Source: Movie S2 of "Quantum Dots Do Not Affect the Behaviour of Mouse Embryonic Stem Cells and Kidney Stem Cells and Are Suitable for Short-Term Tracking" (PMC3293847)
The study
The authors load mouse embryonic stem cells and mouse kidney-derived stem cells (KSCs, a line from neonatal kidney) with positively charged quantum dots and test how suitable the label is for tracking cells.

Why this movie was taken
It is one of a set filming labelled cells with and without mitomycin C, a drug used here to block cell division. This one shows KSCs in 2D culture, labelled with quantum dots (655 nm emission) and treated with mitomycin C. Red is quantum dot fluorescence; grey is the transmitted-light (phase contrast) image recorded at the same time. There is a single overlaid panel, taken on a confocal microscope at 37°C and 5% CO2. The caption gives a 24 h time lapse and the methods one image every 10 min; the file has only about 51 distinct frames, so the interval between them is unsure. No clock or scale bar is visible in the first and last frames.

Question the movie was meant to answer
How do the treated cells behave over time, and what happens to the red label?

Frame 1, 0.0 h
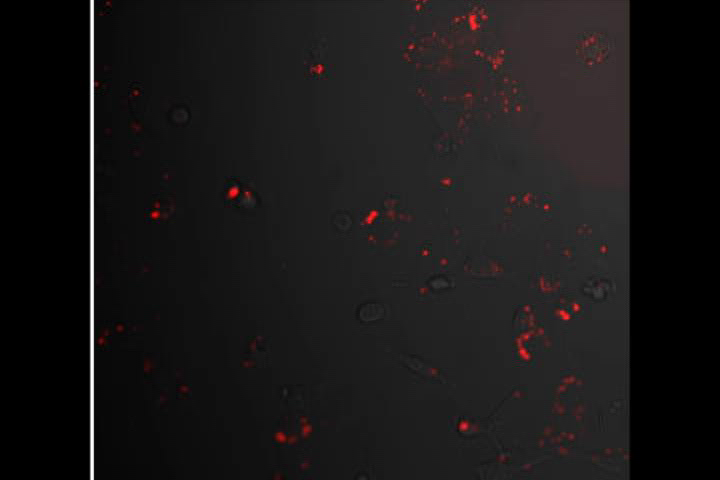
Kidney-derived stem cells (KSCs) normally attach to the dish, crawl and divide. They probably took up the positively charged quantum dots after these bound the negatively charged cell surface; in other cells such particles are endocytosed and collect in endosomes and lysosomes near the nucleus. Dots cannot replicate, so each division shares them between daughters. Mitomycin C crosslinks DNA and blocks replication, but arrested cells can stay metabolically active and motile for some time. Removing division therefore asks whether label is still lost or moved by other routes, such as export, cell death or transfer to neighbours.

At the start the label is punctate, not diffuse, as expected for dots packed in vesicles. Several cells carry puncta in arcs or rings around an unlabelled centre, probably the nucleus, although their thin, spread bodies are barely visible in transmitted light. Loading is very uneven: some cells hold large, bright clusters, a slender spindle-shaped cell has a single spot, and a few rounded or oval bodies have almost none. Those bodies could be loosely attached, dying or simply unlabelled cells. Isolated spots may lie in cells too flat to see, or outside cells on the dish. One frame cannot show motility or arrest.

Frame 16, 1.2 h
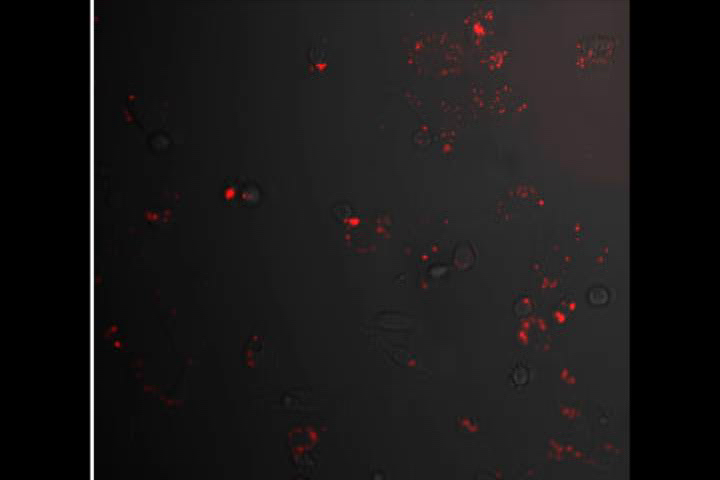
The KSCs are actively remodelling their shape, so mitomycin C has not stopped their cytoskeletal and adhesion machinery. An almost unlabelled oval cell flattens and elongates, probably as new adhesions let actin push its edge outward. This corrects one earlier possibility: that body was a living cell, not debris. The neighbouring spindle cell shortens, then extends again, keeping its single spot.

Other cells round up. A faintly labelled, angular cell becomes a smooth oval, and one beside the heavily loaded cluster contracts to a small sphere. A thin process near the spindle cell disappears as a round, spiky-edged cell appears close by; the spikes may be retraction fibres, though I cannot prove it is the same cell. Rounding could mean detachment, stress or early mitosis in cells that had already replicated, but no division is visible.

The quantum dots stay punctate. In the heavily loaded cell, clusters rearrange from a compact chain into an arc, consistent with vesicles moving as the cell changes shape. Some spots dim, but focus changes could explain that, so label loss is not shown.

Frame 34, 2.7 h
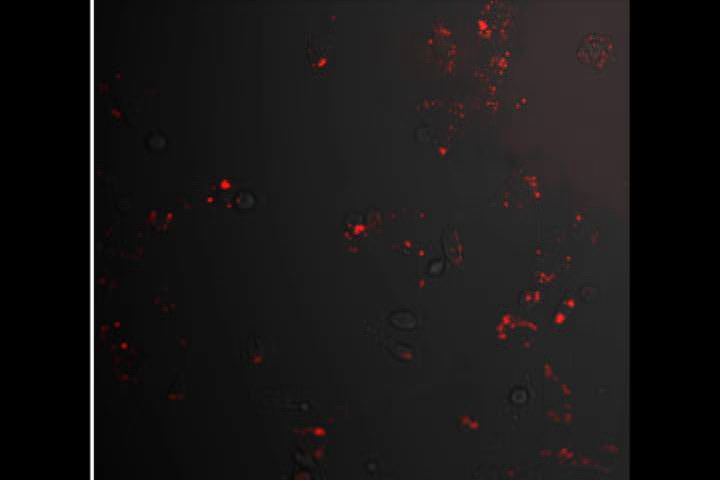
The KSCs keep cycling between spread and contracted shapes, probably as actomyosin tension and adhesion turnover shift, so mitomycin C has still not immobilised them. The nearly unlabelled cell that had flattened draws in to a lens, rounds by 2.2 h and becomes oval again, without dividing. The small sphere beside the heavily loaded cell re-spreads into an angular shape, which argues against death or mitosis as the reason for its earlier rounding. The formerly spiky cell shifts position and turns smooth but stays round, while the dimly labelled oval cell near the centre narrows and lengthens.

The quantum dots largely stay punctate and follow these shape changes. The spindle cell shortens with its spot still at one end, and the heavily loaded cell's arc becomes a cluster with a trailing band. A compact bright cluster next to a round cell separates into one large and several smaller spots. Vesicles spreading apart inside a flattening cell probably explain this, but its outline is too faint to exclude release or transfer.

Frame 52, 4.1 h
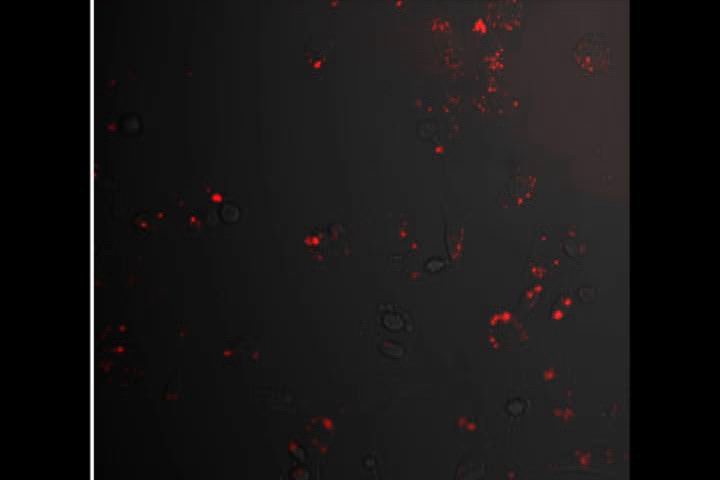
The KSCs stay motile, but one now contracts in a way that may signal stress. The nearly unlabelled oval cell stretches into a teardrop by 3.6 h, then by 4.1 h pulls into a compact body fringed with small bumps. These are probably blebs, where cortical contraction pushes membrane off the actin cortex. Blebbing can be reversible or an early step in apoptosis, and a single frame cannot tell which.

Its spindle-shaped neighbour extends thinly, then shortens, and its quantum dot spot, long held at one end, ends up near the other. Vesicle transport or reorientation of the whole cell could explain this. The brightly labelled cell near the centre shifts by several spot-cluster widths, its puncta moving as a group beside a dimmer companion, so label travels with migrating cells. In the heavily loaded cell, vesicles open into a ring by 3.2 h and then an arc around a clear centre, probably the nucleus. No division or clear transfer is visible.

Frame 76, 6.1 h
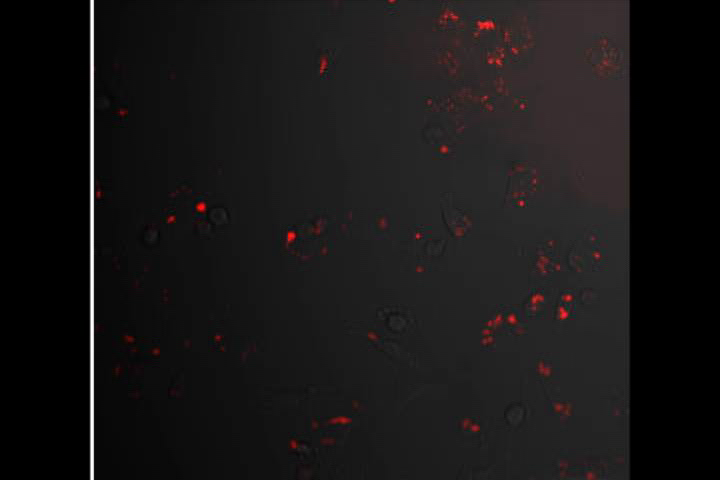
The KSCs keep crawling and changing shape, and label within single cells rearranges to match. The bright cell near the centre advances away from its dimmer companion, its large cluster leading while fainter puncta open into an arc around an unlabelled area, probably the nucleus, as the cell spreads. To the lower left of the blebbing cell, a ring of puncta collapses into a streak, as expected if its cell elongates.

The blebbing cell stays compact, still fringed with bumps after two hours. It neither fragments nor re-spreads, so apoptosis remains unproven. Its spindle neighbour lengthens into a thin process with its spot at one tip, so contraction is not general.

One cell on the far left rounds by 5.1 h, and its two puncta dim and vanish from the focal plane. Rounding probably lifts vesicles out of the optical section, though export or transfer to the nearby labelled cell cannot be excluded. No division is visible.

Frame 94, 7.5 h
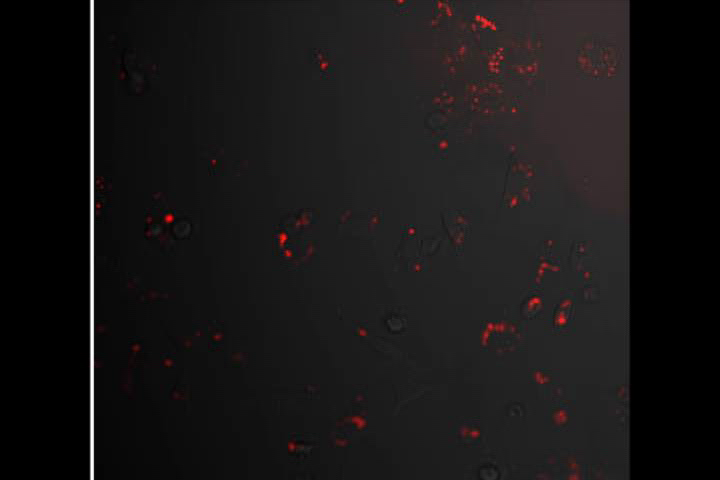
The KSCs are still migrating, and the quantum dots mostly move with them rather than being left behind. At left of centre, the brightest spot and an adjacent round, unlabelled-looking cell travel together, quickly until 7.0 h and then more slowly, until they meet a second round cell. The spot probably sits in a flat carrier cell; now that the cells touch, proximity alone cannot show transfer. In the bright cell near the centre, the main cluster splits in two as its vesicles spread around a clear, probably nuclear, region.

One unlabelled round cell lower down probably dies. It looks larger and paler at 6.1 h, then loses nearly half its phase contrast by 6.5 h and stays in place as a faint outline. Swelling followed by a sudden drop in optical density suggests the membrane ruptured; in other work, apoptotic cells that are not cleared lose membrane integrity (PMC10657445). No viability dye confirms this here.

The blebbing cell loses most of its bumps but remains small and compact. In the lower-right group, one cell's vesicles open from an arc into a ring by 7.5 h, while two strongly labelled neighbours become compact and rounded and keep their puncta. No division is visible.

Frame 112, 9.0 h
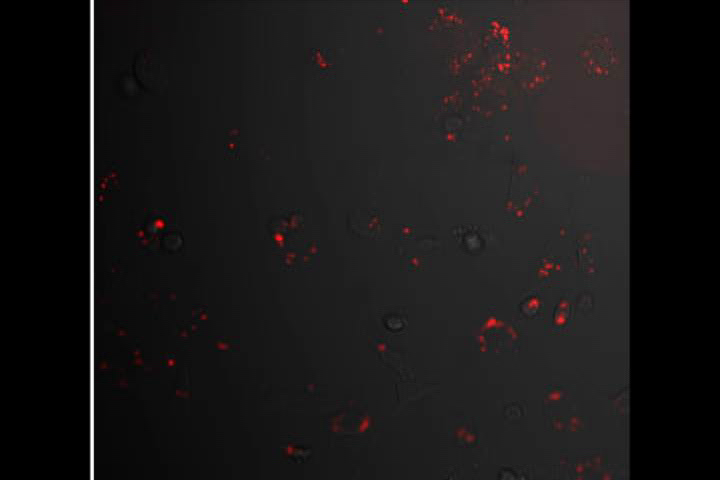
One KSC abruptly loses its spread shape: right of centre, a flat cell with a long straight edge and dim puncta keeps its form until 8.5 h, then by 9.0 h is a compact, rounded body fringed with small bumps. The bumps are probably blebs, pushed out as actomyosin contracts and adhesions fail. This suggests early apoptosis, perhaps from mitomycin C damage, but rounding before division or reversible blebbing remain possible. Its quantum dots are no longer visible; they may have moved out of focus as it rounded, so release is not shown.

The earlier blebbing cell becomes a smooth oval but stays compact, without obvious fragmentation, so blebbing need not lead quickly to break-up.

Elsewhere, vesicles spread further around clear, probably nuclear, centres: a cell near the lower edge opens its clusters into a ring. The brightest spot at left keeps moving with its two round companions, with no clear transfer.

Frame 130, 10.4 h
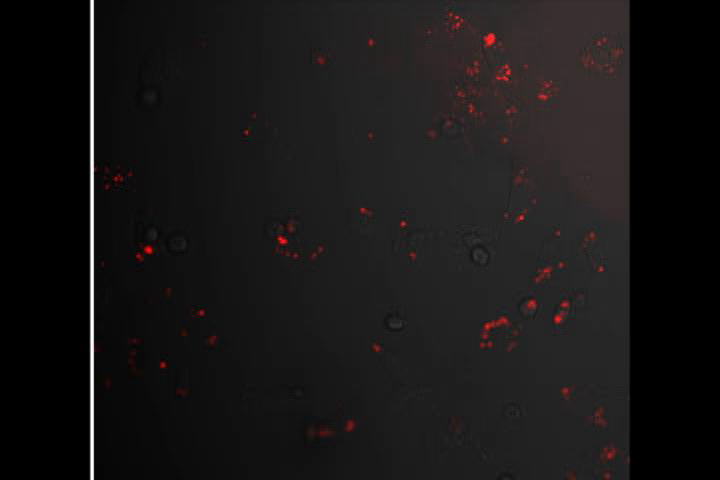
The recently blebbing KSC right of centre does not re-spread, and may be breaking up. By 9.5 h a smooth round body sits beside the bumpy remnant, and by 10.4 h the remnant is faint while the round body stays distinct. Apoptotic fragmentation is plausible, though division or a second, previously overlapped cell is not excluded. A straight-edged, labelled neighbour stays spread, so collapse is not general.

In a heavily loaded cell of the dense upper-right group, quantum dot vesicles separate into a compact cluster and a smaller ring, with a thin edge between them, probably as the cell elongates around its nucleus; overlapping cells could look similar.

Near the lower edge, a small, refractile, labelled body keeps its place until 9.5 h while the cell with ringed puncta stretches its vesicles toward it. By 9.9 h they meet and the body loses its refractile outline; by 10.4 h it cannot be told apart and the ring has become a streak beside a spot. Contact, overlap or engulfment of a dying cell could explain this; engulfment would transfer label, but is unproven.

At far left, the brightest spot shifts around one round cell and away from the other, giving no sign of transfer to the second.

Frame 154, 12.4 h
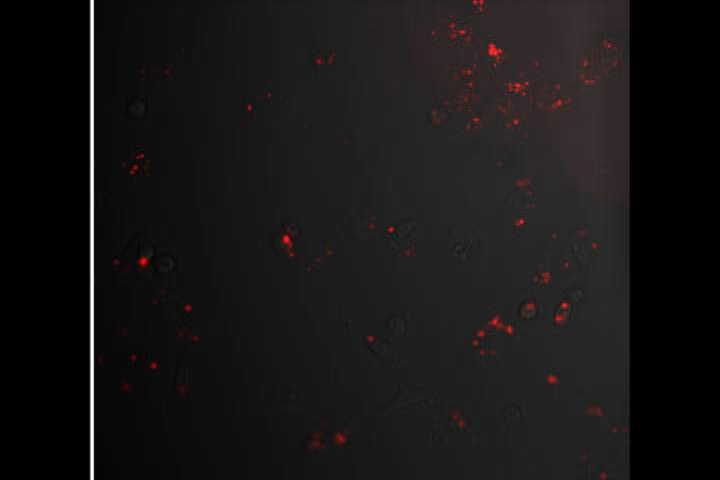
The collapsed KSC right of centre now appears to be breaking up, which strengthens the case for apoptosis. Its smooth round body becomes lobed by 10.9 h, is a clump of small bodies by 11.4 h and leaves only faint remains by 12.4 h. No paired daughters re-spread, so division is now unlikely. Apart from one dim patch at 10.9 h, no quantum dot signal remains with the pieces, but this does not show where the label went.

The earlier blebbing cell has probably died too. Between 10.4 and 10.9 h it abruptly loses more than half its phase contrast and stays as a pale, stationary oval, as expected if its membrane ruptured and its contents leaked out.

Label is fading in one of the two rounded cells at right: by 11.4 h its signal is about half its 6.5 h level, while its outline is unchanged and the neighbouring ring of vesicles stays bright. Export, quenching or vesicles leaving the focal plane could explain this.

Below the dense upper-right group, a round cell first lies beside a dim spot; by 12.4 h puncta lie within its outline. Uptake, overlap or focus could explain this. At far left, a cell's puncta move inward as a tight group.

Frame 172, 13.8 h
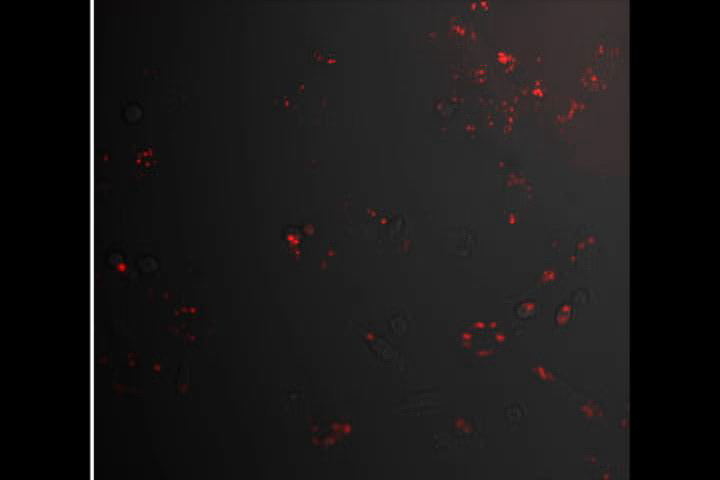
The KSCs remain motile, and one apparent label uptake now looks less likely. Below the dense upper-right group, the round cell loses most signal from its interior by 13.3 h as a neighbour's vesicles open into a large ring beside it; by 13.8 h the puncta lie mostly around its edge. Overlap therefore fits better than engulfment.

Near the lower edge, two clusters join into one arc. They are spaced much like opposite sides of the ring seen there at 9.0 h, so they probably belong to one cell, around its nucleus. The small labelled body that this cell reached at 9.9 h is still not seen as a separate object, so engulfment remains possible.

A candidate for label leaving a cell lies beside the bright cell near the centre. A small, pale round body gains dim, diffuse signal by 13.3 h and sits further from the main cluster by 13.8 h. It could be a bleb or fragment carrying label, or another cell receiving it, but out-of-focus vesicles could look the same.

At lower right, a cell's vesicles widen into a complete ring, probably as it spreads around its nucleus. No division is visible.

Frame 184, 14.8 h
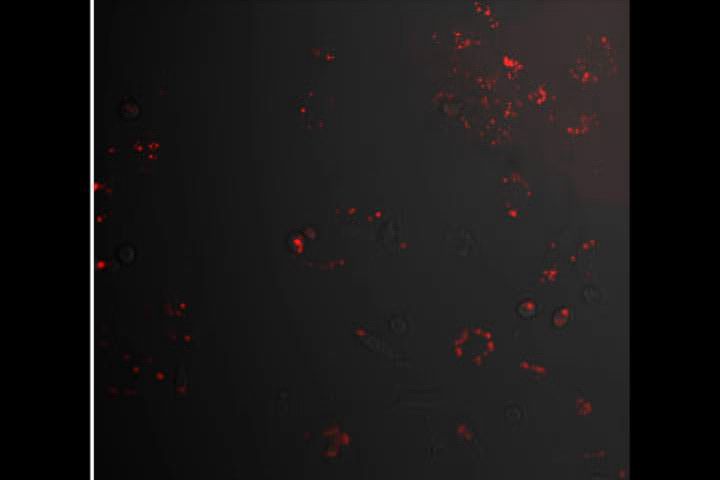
The KSCs are still crawling and spreading, and their quantum dot vesicles keep reorganising around what are probably nuclei. At lower right, the gapped, elongated ring becomes rounder and more continuous by 14.8 h. Below the dense group, scattered puncta and a separate bright spot now outline one open ring, so they probably share one cell. Beneath the bright cell near the centre, the companion's two puncta stretch into a curved row, as expected if that cell extends around its nucleus.

The bright cell's own vesicles draw into a compact cluster. The pale, dimly labelled body stays beside it and moves no further away, so a bleb, an attached fragment or a neighbouring cell remain possible; release is not shown.

At far left, the brightest spot and one round cell shift together to the field's edge, where the other round cell is lost from view. New labelled puncta appear at the same edge, probably in a cell migrating in, so label can enter or leave this view without uptake or loss. No division is visible.

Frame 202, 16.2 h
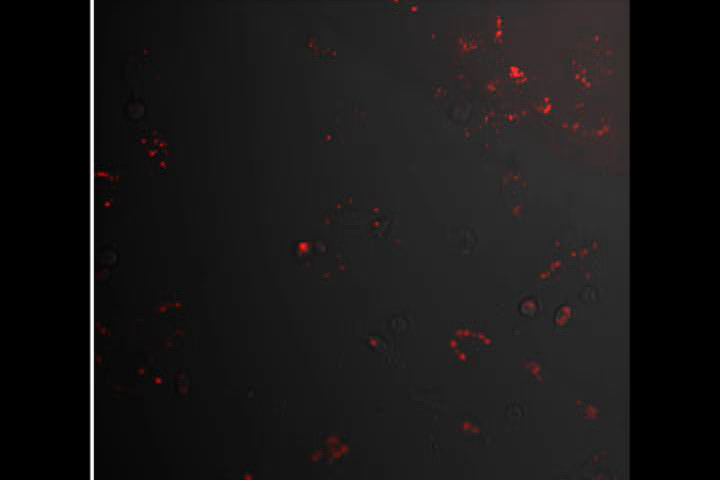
The KSCs continue to contract and spread, and one rounded cell keeps losing label. Of the two compact, labelled cells at right, one now carries only about a fifth of its 6.5 h signal, although it has hardly moved and its phase contrast is unchanged. Bleaching alone is unlikely, because the nearby ring of vesicles is about as bright as before. Export, quenching inside vesicles, or vesicles rising out of the optical section remain possible.

The candidate near the centre looks weaker. The pale body beside the bright cell meets the labelled cluster by 15.3 h, then lies apart as a round, nearly unlabelled body by 16.2 h. Its earlier dim signal was probably overlapping or out-of-focus vesicles.

The spindle cell stays stretched until 15.8 h, then shortens into a compact oval with its spot still inside, so strong contraction need not expel label. At lower right, the ring of vesicles breaks up by 15.8 h and becomes an open arc, probably as its cell changes shape.

Below the dense group, the open ring fades, and its brightest spot dims late. Vesicles leaving focus could explain this. At far left, the brightest spot exits the field. No division is visible.

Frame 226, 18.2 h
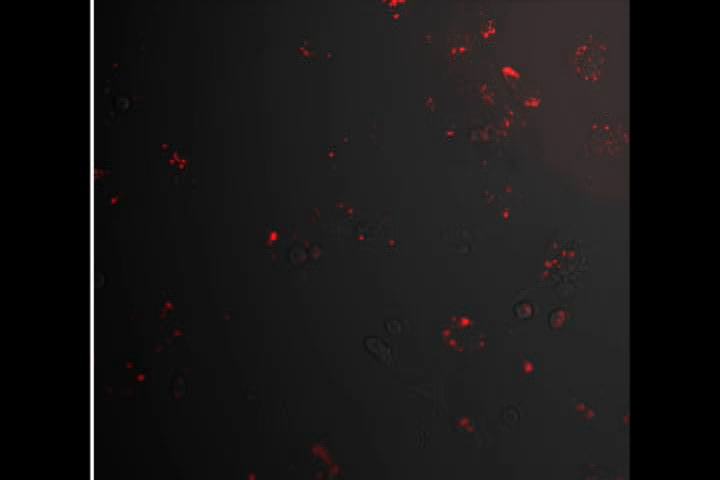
A second KSC right of centre abruptly collapses. Above the two rounded, labelled cells, a flat cell with a loose row of puncta stays spread at 17.7 h, but by 18.2 h a compact, bumpy body lies there. This is probably blebbing driven by cortical contraction, consistent with early apoptosis, though not yet irreversible. Quantum dot puncta lie along one side of the body and have drawn closer together. They need not all be its own: a brighter cluster had lain separately beside the row for many hours, probably in another cell, and now meets it. Retention of label through collapse is therefore likely but not certain.

The spindle cell loses its long-held spot by 16.7 h, then spreads into a broader, unlabelled-looking shape by 18.2 h. Export is possible, but the vesicle may have left focus. Near the centre, the brightest cluster pulls away from a round body it had overlain, leaving it pale; a smaller body alongside is dimly labelled again, so uptake there stays open.

Other vesicles spread into speckled rings at upper right, and the lower-right arc closes again, probably around nuclei. No division is visible.

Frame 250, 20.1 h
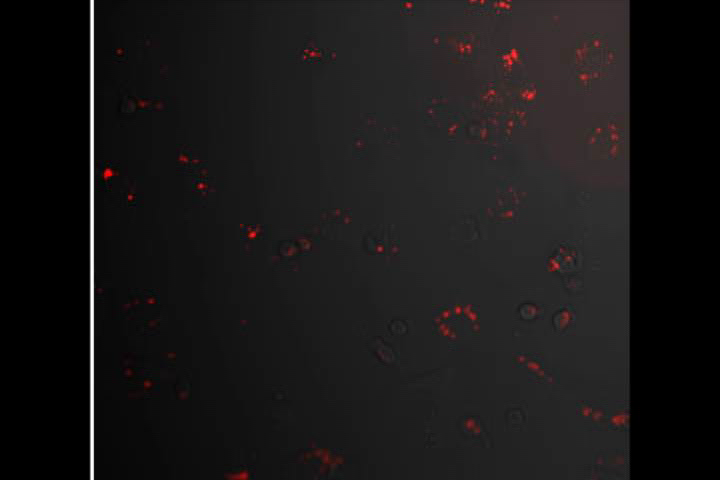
The KSCs keep migrating, and two apparent losses of quantum dots look reversible. Below the dense group, the ring that faded earlier re-forms as speckled puncta, and the spindle cell, oval again by 20.1 h, shows a faint internal signal. Vesicles returning to focus explain this better than export, though renewed uptake is possible.

At far left, a brightly labelled cell comes fully into view by 18.7 h. It is not the brightest spot returning: it has been at this edge since 14.8 h, when that spot was still visible farther along the edge. Migration therefore both removes label from this view and adds it.

Just inward from it, another cell's compact vesicle cluster strings into a line by 19.2 h, then separates into groups as it moves inward. At lower right, a single spot draws into a streak, probably as its cell elongates.

The second collapsed cell contracts further, with puncta over and beside it, and has not obviously fragmented, so death remains unproven.

Near the centre, both round bodies follow the bright cluster. The larger, previously pale one carries dim signal from 19.2 h onward, keeping uptake open, but an overlapping flat cell could look identical. No division is visible.

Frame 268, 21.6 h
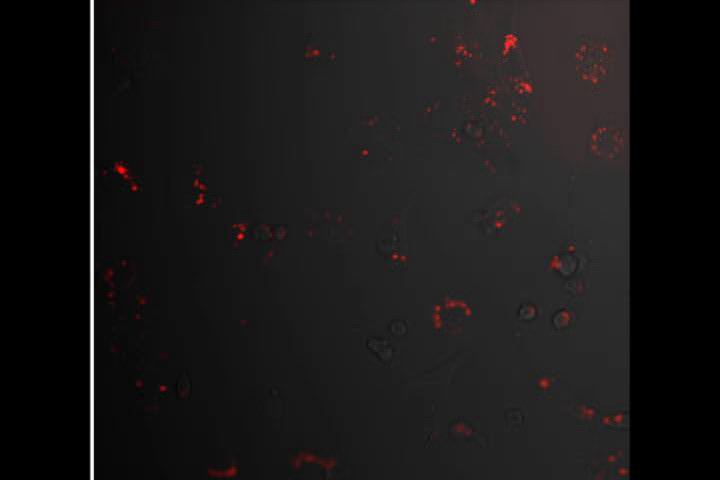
The second collapsed KSC right of centre calms its cortex: its bumpy body becomes smooth and round by 21.1–21.6 h without fragmenting, so blebbing has probably subsided, though death is not excluded. A punctum seen over its centre at 21.1 h is gone by 21.6 h, and the quantum dots now sit at its edge. The strongest edge cluster appears continuous with one that lay beside the cell before it collapsed, so it may belong to a neighbour; shed material or a protrusion are also possible.

The spindle cell spreads into a lobed shape by 21.1 h and its faint signal disappears again, which fits vesicles shifting out of focus as it changes thickness. At lower right, the streak of vesicles compacts into one spot between 20.6 and 21.1 h, probably as its cell contracts.

At left, separated vesicle groups gather into a short column, while puncta at the field's edge become a loose ring, probably in an arriving cell. Near the centre, both round bodies close on the bright cluster and stay dimly labelled; separate faint puncta below suggest an underlying flat cell, so uptake remains unproven. No division is visible.

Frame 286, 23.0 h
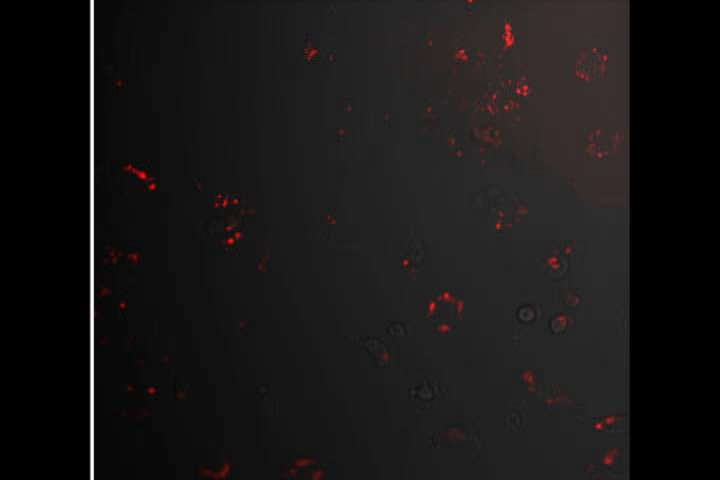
The second collapsed KSC at right has probably died. Smooth and round until 22.1 h, it loses about 40% of its phase contrast by 22.5 h and is left as a pale crescent, which suggests its membrane has ruptured. Puncta stay at its edge, largely unchanged, so this step releases no obvious label, although some may belong to a neighbour. Below it, one of the two rounded, labelled cells now shows almost no signal while its outline stays crisp, so its long decline is nearly complete.

Two labelled KSCs at left converge while their quantum dots stay in vesicle-like puncta. The vesicle column moves down and inward, its puncta grouping more tightly as it nears the bright cluster. The two round bodies pass around that cluster, and by 23.0 h one looks pale although the other stays dim. That favours overlap over stable uptake in the paler body; contact alone cannot show transfer.

Below centre, a thin, unlabelled-looking KSC keeps its long processes until 22.1 h, then becomes a compact body by 22.5 h and bumpy by 23.0 h. Lost adhesion with actomyosin contraction is likely, and early apoptosis possible. The spindle cell narrows to an oval and shows a dim spot again. No division is visible.

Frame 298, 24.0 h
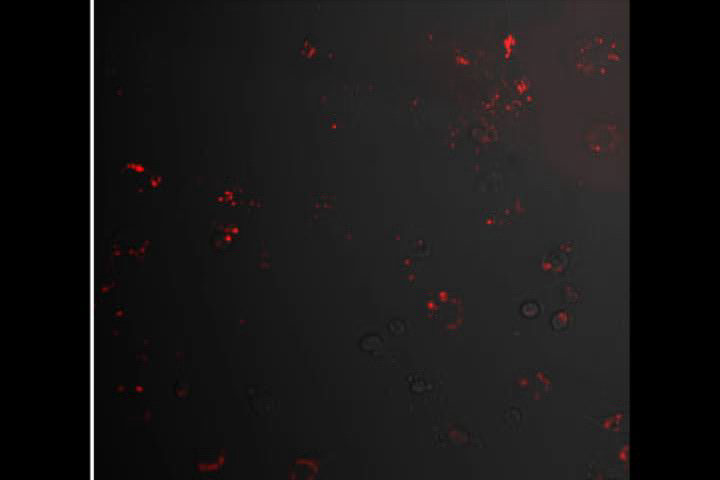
The KSCs end the 24 h still reshaping, with quantum dots still concentrated in puncta, as expected for lasting storage in endosomes and lysosomes. The spindle cell rounds by 23.5 h, then becomes a broader oval as its spot disappears again, so this could be another focus change. The thin cell that collapsed below centre stays compact and bumpy without re-spreading, leaving early apoptosis possible. An unlabelled-looking neighbour to its left spreads from a small body into a faint, broad outline, probably by forming new adhesions.

At lower right, a spot and scattered puncta gather into a loose ring, probably around a nucleus. The long-ringed cell right of centre keeps two strong clusters while the rest of its ring fades. At left, the paler round body is no longer distinct beside its dim companion, so transfer remains unresolved.

Across the movie, no clear division or transfer is visible. Most label stays in puncta carried by motile cells, so blocking division goes with good retention overall. The exception is two rounded cells at right, one nearly unlabelled by the end and the other reduced to about a quarter. Death and focus changes prevent proof of complete retention.

